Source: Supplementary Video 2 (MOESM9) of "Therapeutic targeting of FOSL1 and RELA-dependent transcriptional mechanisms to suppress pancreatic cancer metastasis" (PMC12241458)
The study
The authors ask how an oncogenic signal (EGF, which activates MAPK signalling) and an inflammatory signal (TNFα, which activates NF-κB signalling), alone or together, affect human pancreatic ductal adenocarcinoma cell lines in culture.

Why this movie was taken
It is the EGF-only condition of a single-cell tracking assay in AsPC-1 cells; companion movies show vehicle, TNFα, and EGF plus TNFα. Single panel, 97 frames. Bright spots on a dark background are the detected cells; the label is not stated in the main text. Coloured outlines and lines appear to be an overlay from automated tracking software, with colours seemingly separating individual tracks rather than reporting a marker. The paper gives ×10 magnification and imaging every 15 min over 48 h, but 97 frames at 15 min would cover only 24 h, so the interval or duration of this file is unsure. No clock or scale bar is visible in the frames supplied.

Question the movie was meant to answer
How do individual AsPC-1 cells move over time in the presence of EGF alone?

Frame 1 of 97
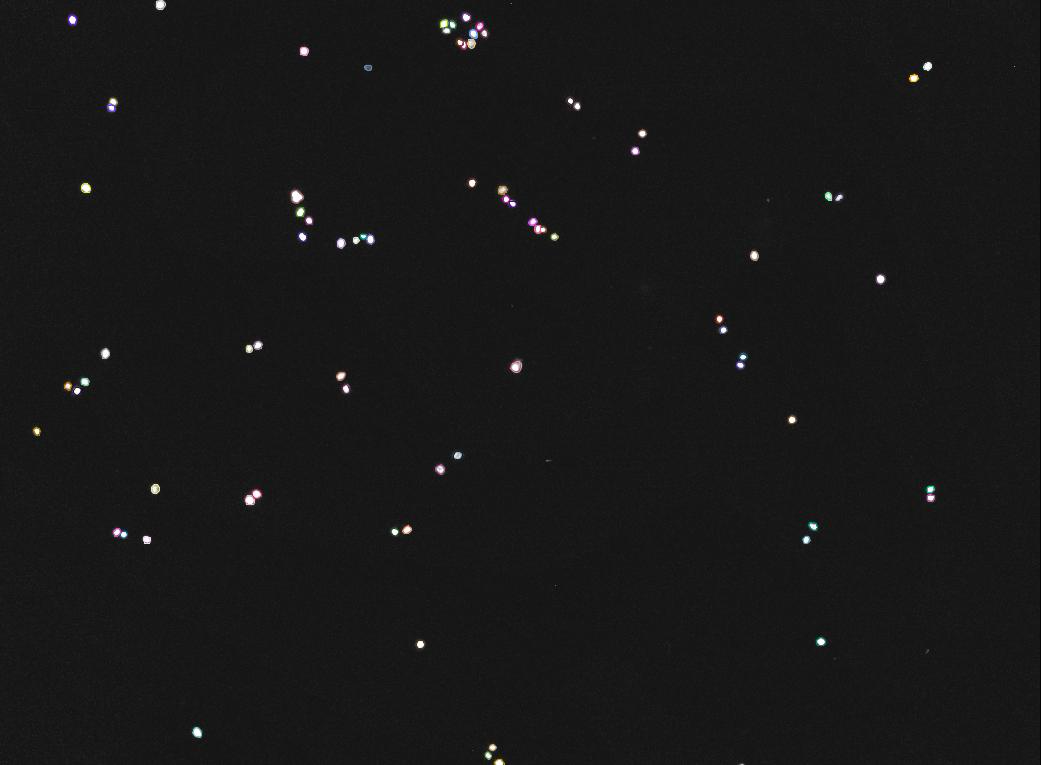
These are AsPC-1 cells, a human pancreatic ductal adenocarcinoma line derived from ascites and known to carry mutant KRAS, so their MAPK pathway probably has some drive even before ligand arrives. In epithelial cancer cells generally, EGF binds EGFR and signals through RAS-ERK and PI3K to actin and adhesions. Rac- and Arp2/3-driven protrusion pushes the front, integrin adhesions grip the substrate, and myosin II retracts the rear. ERK also promotes turnover of adhesions and can loosen cadherin junctions, while the same ligand encourages division. The experiment asks how far and how persistently individual cells travel with EGF alone, without TNFα's NF-κB input.

At the start the culture is sparse, with roughly seventy to eighty compact, rounded signals, probably nuclei, although the label is not stated and no cell edges or protrusions are visible. Most cells have open substrate around them, yet many sit in close pairs, short chains or one group of about ten. These could be recent sisters, cells held by cadherin contacts, or cells that simply settled together at seeding. Such neighbours may restrain one another, whereas solitary cells are freer to roam. No displacement has accumulated, so neither motility nor an EGF effect can be judged yet.

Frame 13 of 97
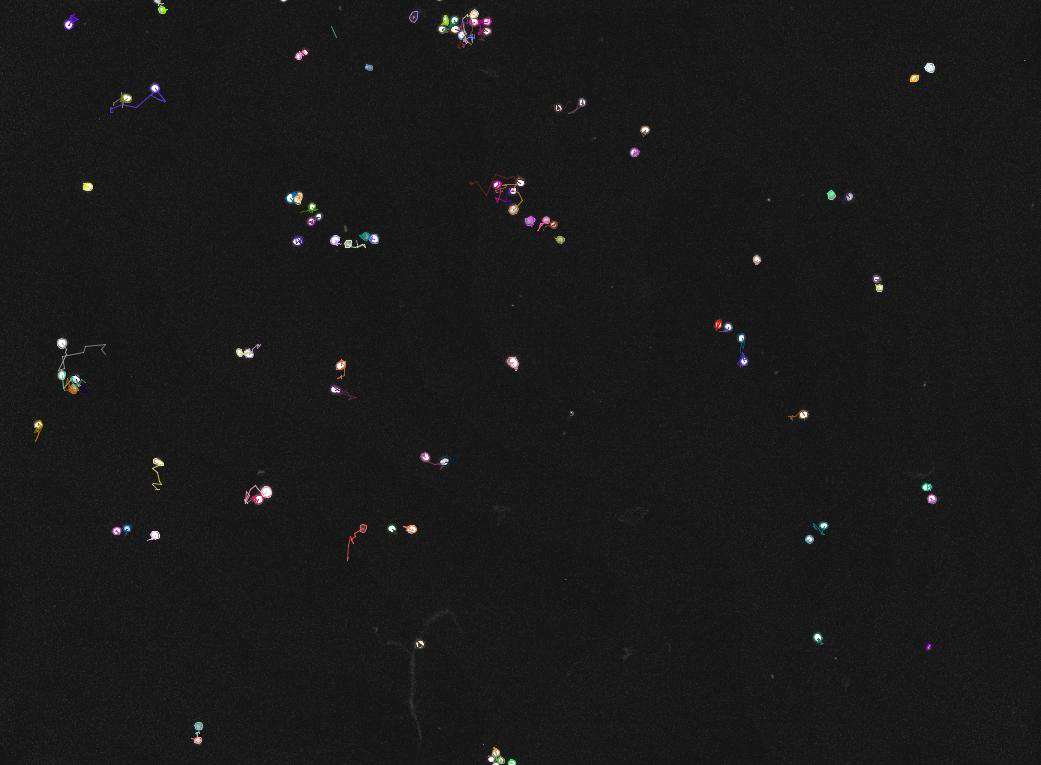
Under EGF, these AsPC-1 cells have begun to move, but very unevenly. One solitary cell travels several nuclear widths to a neighbouring trio, touches it, then turns back and moves away again, as if contact damped Rac at its front and a new front formed on the free side. Two paired cells part, one going farther. Elsewhere, a loner joins the end of a chain, which gathers into a tighter group, so contact does not always repel. These tracks bend and pause, suggesting that protrusive fronts form and are replaced. The largest cluster reshuffles but stays put, probably because its contacts hold it together.

Several isolated cells hardly move, so my earlier expectation that solitary cells roam more freely holds only in part; adhesion strength, EGFR level or cell-cycle stage may also differ. A few single nuclei become close doublets, consistent with division, although overlapping nuclei resolving apart could look the same. One mobile track follows an object lacking a bright nucleus, so it may not be a cell. Only the vehicle movie can show how much of this depends on EGF.

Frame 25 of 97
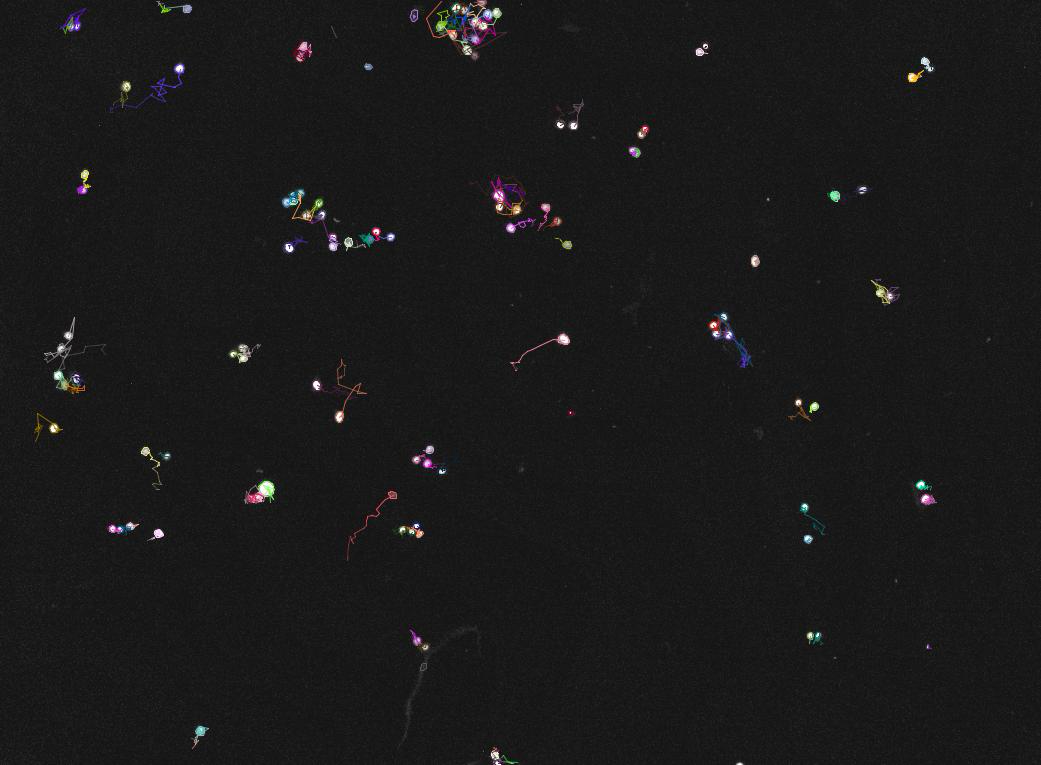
Proliferation now runs alongside migration. Several well-isolated nuclei have become close pairs with no neighbour arriving, and one pair has become a group of four. This strengthens the division reading of earlier doublets. EGF and mutant KRAS could both feed ERK-driven cycling, but cells already committed at the start would divide too. Because sisters mostly stay close, division probably helps build the clusters, including the largest, which is now more crowded. In one bright pair a rounded signal swells to about twice its earlier area, perhaps a prolonged mitotic arrest, a polyploid nucleus or cells lying on top of one another.

Motility switches on and off within one cell. A solitary cell that barely moved for the first half of the interval then set off on a nearly straight run, as if it had stabilised a single Rac-driven front; stationary cells are therefore not necessarily immotile. Another met its neighbour, moved away and turned again, resembling contact inhibition of locomotion, although identities could swap at contact. Two members of a loose foursome rejoined their partners, suggesting attraction or retained adhesion. The two nuclei newly present in open space may have settled from the medium.

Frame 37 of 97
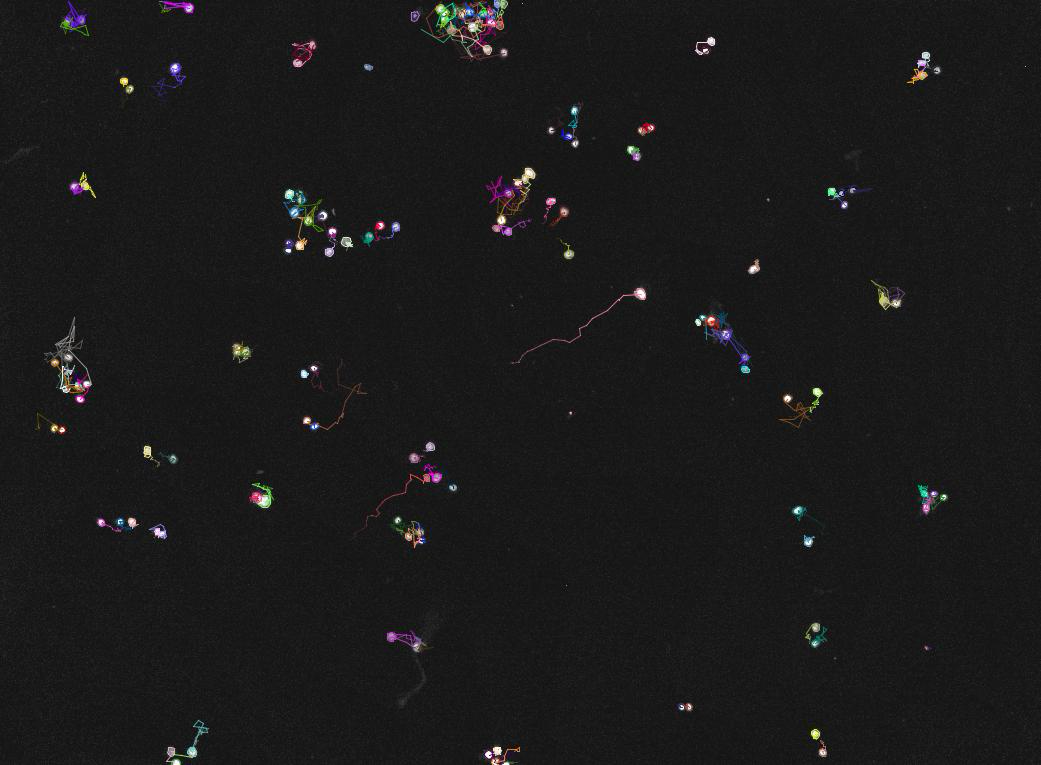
Division and migration now alternate within single cells. The two neighbours that met and separated earlier each become a close nuclear pair. One barely moves beforehand; the other travels on, halts and then splits, which fits the loss of adhesion and front-rear polarity as a cell rounds for mitosis. A formerly two-cell group now holds four nuclei, and other singles have doubled, still mostly side by side.

The solitary runner keeps nearly the same heading through slight kinks and has not divided, so its polarity has outlasted many protrusion cycles. With uniform EGF, that direction probably comes from internal Rac-actin feedback rather than a gradient.

Contacts restrain cells without freezing them: one compact group stretches into a chain, and another, whose members had been circling one another, opens up. The dim tracked object I doubted advances to a cluster and stops there, making a weakly labelled cell more plausible. Two doublets newly present in open space may have settled there.

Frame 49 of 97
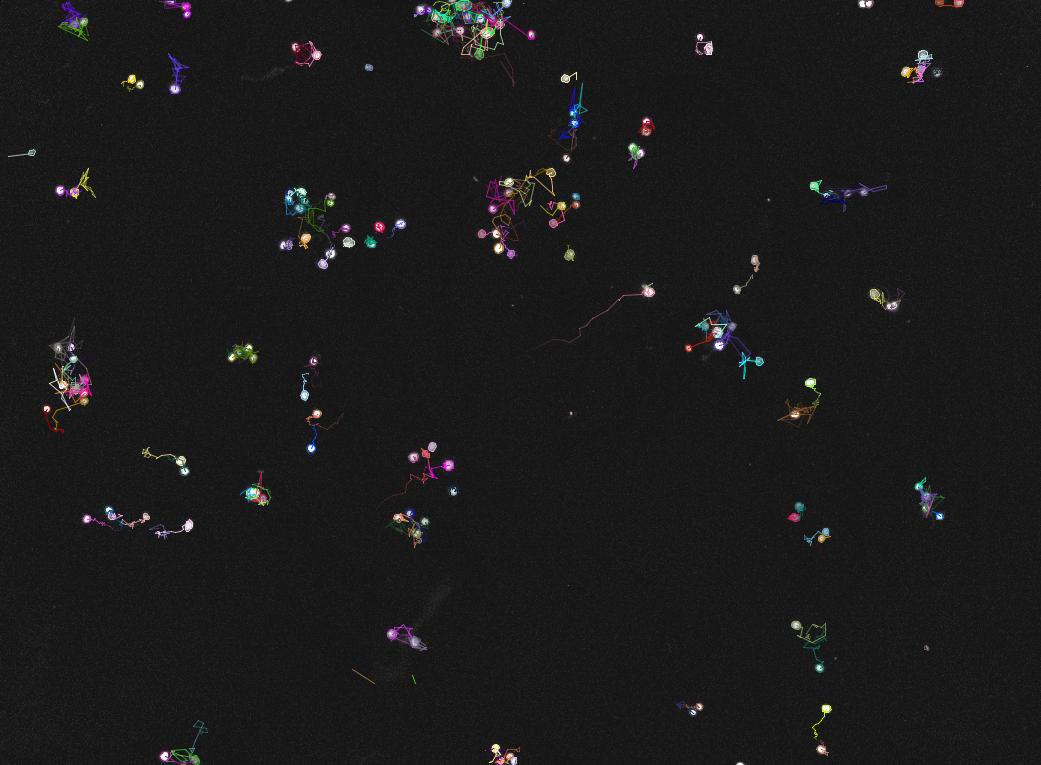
Sister cells are now moving apart, so division is supplying migrants as well as crowding clusters. Both nuclear pairs formed by the two former neighbours open gradually into a loose column of four. Other close pairs separate too, and a nearly stationary cell gives rise to two nuclei, one of which moves away. After mitosis, daughters respread and rebuild polarity, and contact repulsion may then drive them apart; EGF-ERK loosening of cadherin junctions could help. My view that sisters mostly stay close therefore fits only their early phase.

The long-distance runner stops early in the interval and hardly moves afterwards. Its persistence was a temporary polarised state, ended perhaps by front collapse, firmer adhesion or approaching mitosis, though no division is clear.

Separation is not universal: one cell crosses to its partner and settles beside it. The upper central cluster loosens as it gains nuclei, and one cell protrudes from the largest cluster's edge while the rest stays put, so cohesion is weakest at margins.

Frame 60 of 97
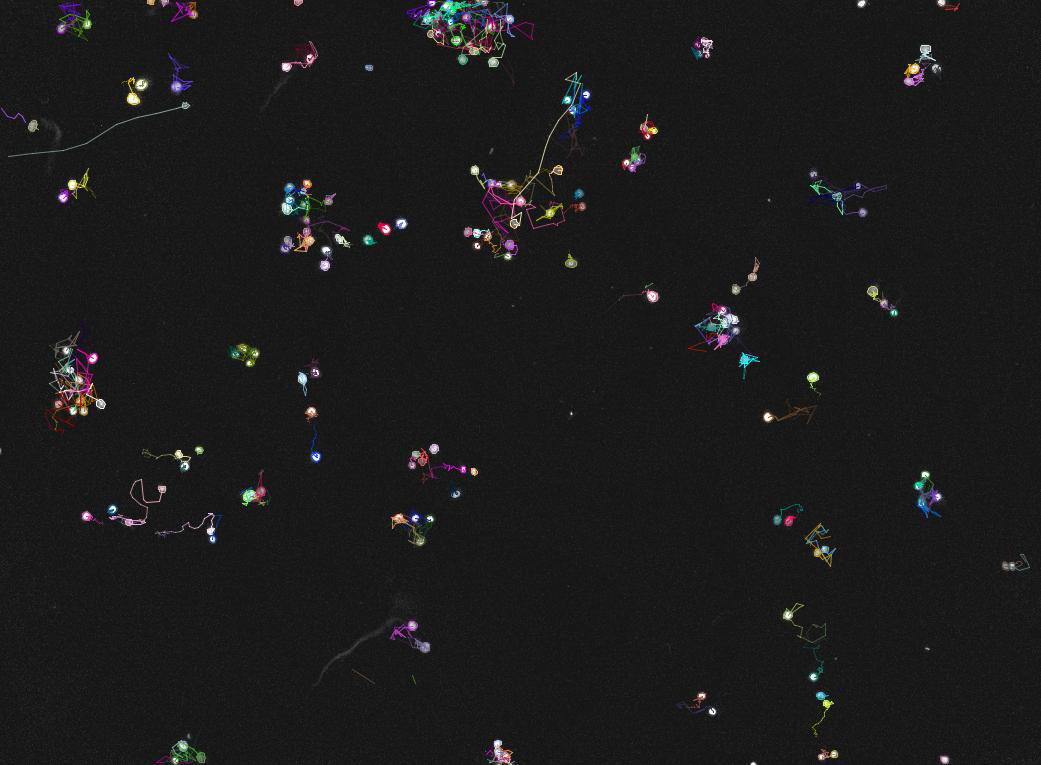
A persistent run now ends at other cells, so contact seems to help reset polarity under EGF. One cell leaves the small group above the upper central cluster, crosses the gap on a nearly straight path and runs into that cluster. Such an encounter probably suppresses Rac at the front or engages cadherins, though spontaneous front collapse could also halt a run. A cell leaving the lower-left chain instead loops back with no visible neighbour in its way, so polarity also drifts internally. A small object enters fast from the left margin and then stops dead near a cell; it has less than half the area of a typical nucleus and does not shift at all afterwards, so it is more likely a drifting particle that stuck than a migrating cell.

Division follows movement again: the mobile cell at the end of that chain advances, then becomes two close nuclei, and nuclei also double in the lower-right column. In the loose column of four sisters, one returns to its neighbour, so their separation was reversible rather than lasting repulsion. The earlier long-distance runner remains single and nearly still, which leaves approaching mitosis unsupported as the reason it stopped.

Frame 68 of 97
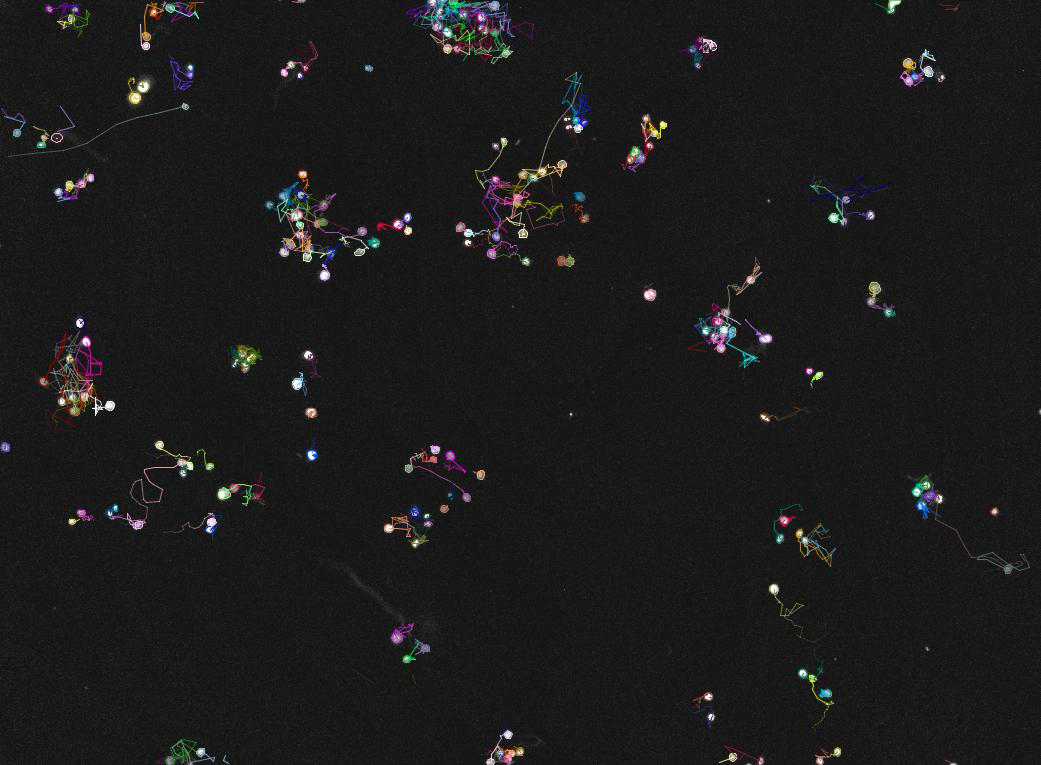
Migrating cells are now moving between groups under EGF, so clusters exchange members as well as grow by division. At the right margin, two adjacent cells first advance together; then one leaves its partner, crosses open substrate within about three frames and joins a compact cluster, while the partner turns back and retraces its path. Partners can therefore share a front for a while and then take opposite polarities. The looping cell from the lower-left chain straightens its path and joins the small trio above, which was already opening out. Both arrivals end at contacts, which fits local loss of Rac-driven protrusion plus cadherin engagement, although cells could also be attracted by released cues. The small object that came in from the left margin has not shifted, while its neighbour moves off, so it behaves as an inert particle.

Division continues: a stationary single cell on the right, the outer cell of the upper-left cluster's side arm and the end cell of the lower-left chain each become close pairs. Cells also work outward from the left-hand cluster's ends, supporting weaker cohesion at margins. The loose column of four hardly changes, so uniform EGF permits movement without compelling it.

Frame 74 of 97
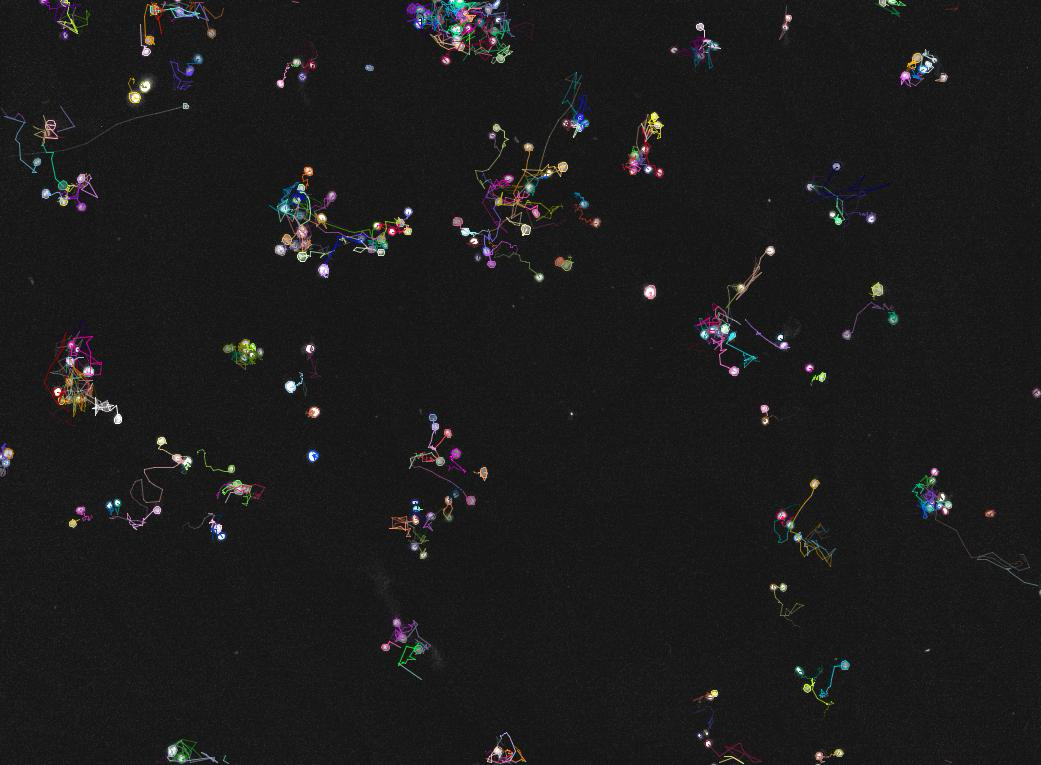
Cells under EGF keep exchanging partners, and departures and returns both occur at group margins. Near the left margin, one cell leaves its neighbours and reaches the small cluster below within a few frames, while a companion follows part of the way. One member of the right-hand trio breaks away, and another cell runs outward from the lower-right group. The partner left behind at the right margin, which had already turned back, pauses and then carries on to the edge, so the two former neighbours now move in opposite directions. Conversely, the topmost cell of the left-hand cluster drops back into it, suggesting that retained adhesion or a failed Rac-driven front can reverse an exit. The upper-left cluster's side arm gains cells from the main body, making it a fuller bridge.

Division continues: the single cell in the right-hand column and the previously mobile cell below the lower-right group become close pairs. Left of centre, an enlarged bright signal resolves into two, fitting mitotic chromatin if the label is nuclear, although it had been large for many frames and stacked cells are possible.

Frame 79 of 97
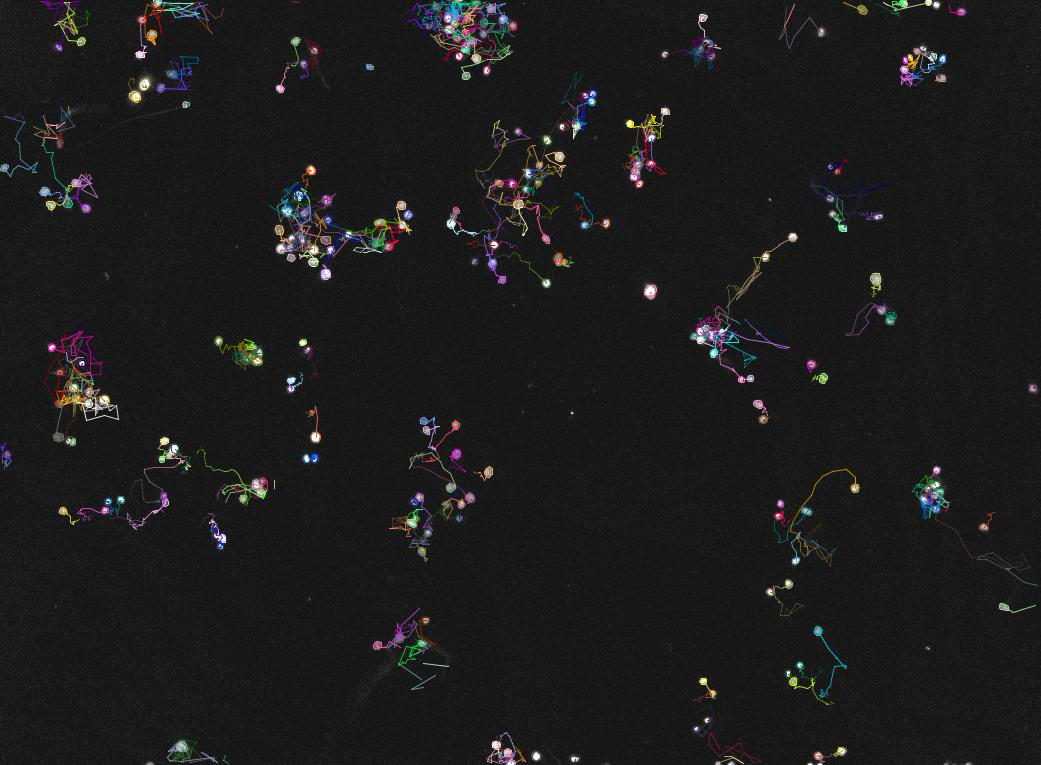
Division now comes in a cluster of near-coincident events among the isolated cells left of centre. One becomes a close pair first; within two frames the cell above and the lowest cell of the same column double too. The upper signal briefly narrows to a bright bar before splitting, which strongly suggests aligned, then separating, mitotic chromatin, supporting a nuclear label. Shared timing could reflect common ancestry, or chance. The remaining single cell moves down beside the newly divided lowest one.

Exits again prove reversible: the cell that left the right-hand trio returns to its partners, and a cell lying outside the compact cluster nearby goes back in, so leaving is often excursion rather than dispersal. By contrast, the lower-right outward runner keeps going along a smooth arc, and two cells extend away from that compact cluster in file, perhaps still linked. A cell farther down turns sharply midway, consistent with front replacement. Two cells now lie below the left-hand cluster, while its side cell withdraws into it.

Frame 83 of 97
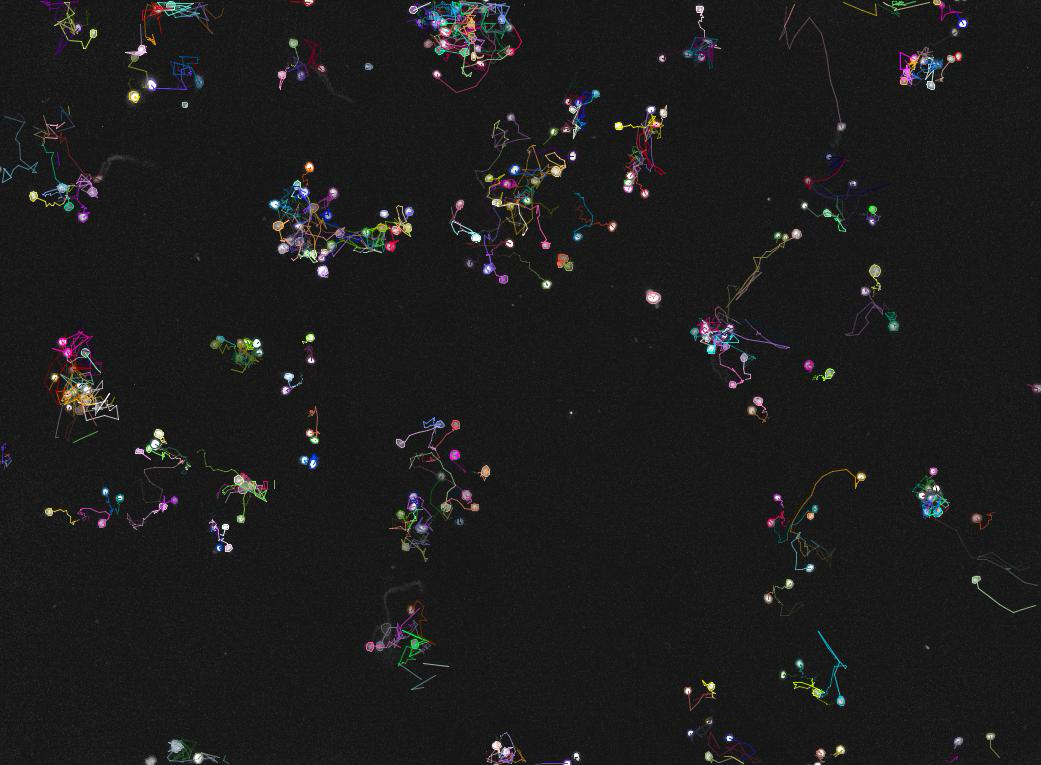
Division has now reached the last undivided cell in the column left of centre. It stays put, then becomes two adjacent nuclei late in the interval, so all four cells there have doubled within about five frames of one another, which makes shared ancestry or cell-cycle timing more plausible. The topmost sisters are already opening, probably as they respread and rebuild adhesions. The earlier long-distance runner, until now single, stretches and then shows a smaller, dimmer body and a faint fragment at its edge; an unequal, abnormal mitosis of its large nucleus would fit, as would nuclear fragmentation.

Excursions keep reversing. The two cells below the left-hand cluster re-enter it, and the sharply turning cell at lower right almost retraces its outward leg toward its group, perhaps pulled by a retained contact or following its own adhesive trail. In the file leaving the compact cluster, the rear cell catches up and becomes two nuclei while the leader barely advances.

The lower-right arcing runner nearly stops in open substrate, so its front can collapse without contact. A cell from the upper margin covers about nine nuclear widths in four frames with a faint streak trailing it, so it is probably loosely attached or being carried rather than crawling.

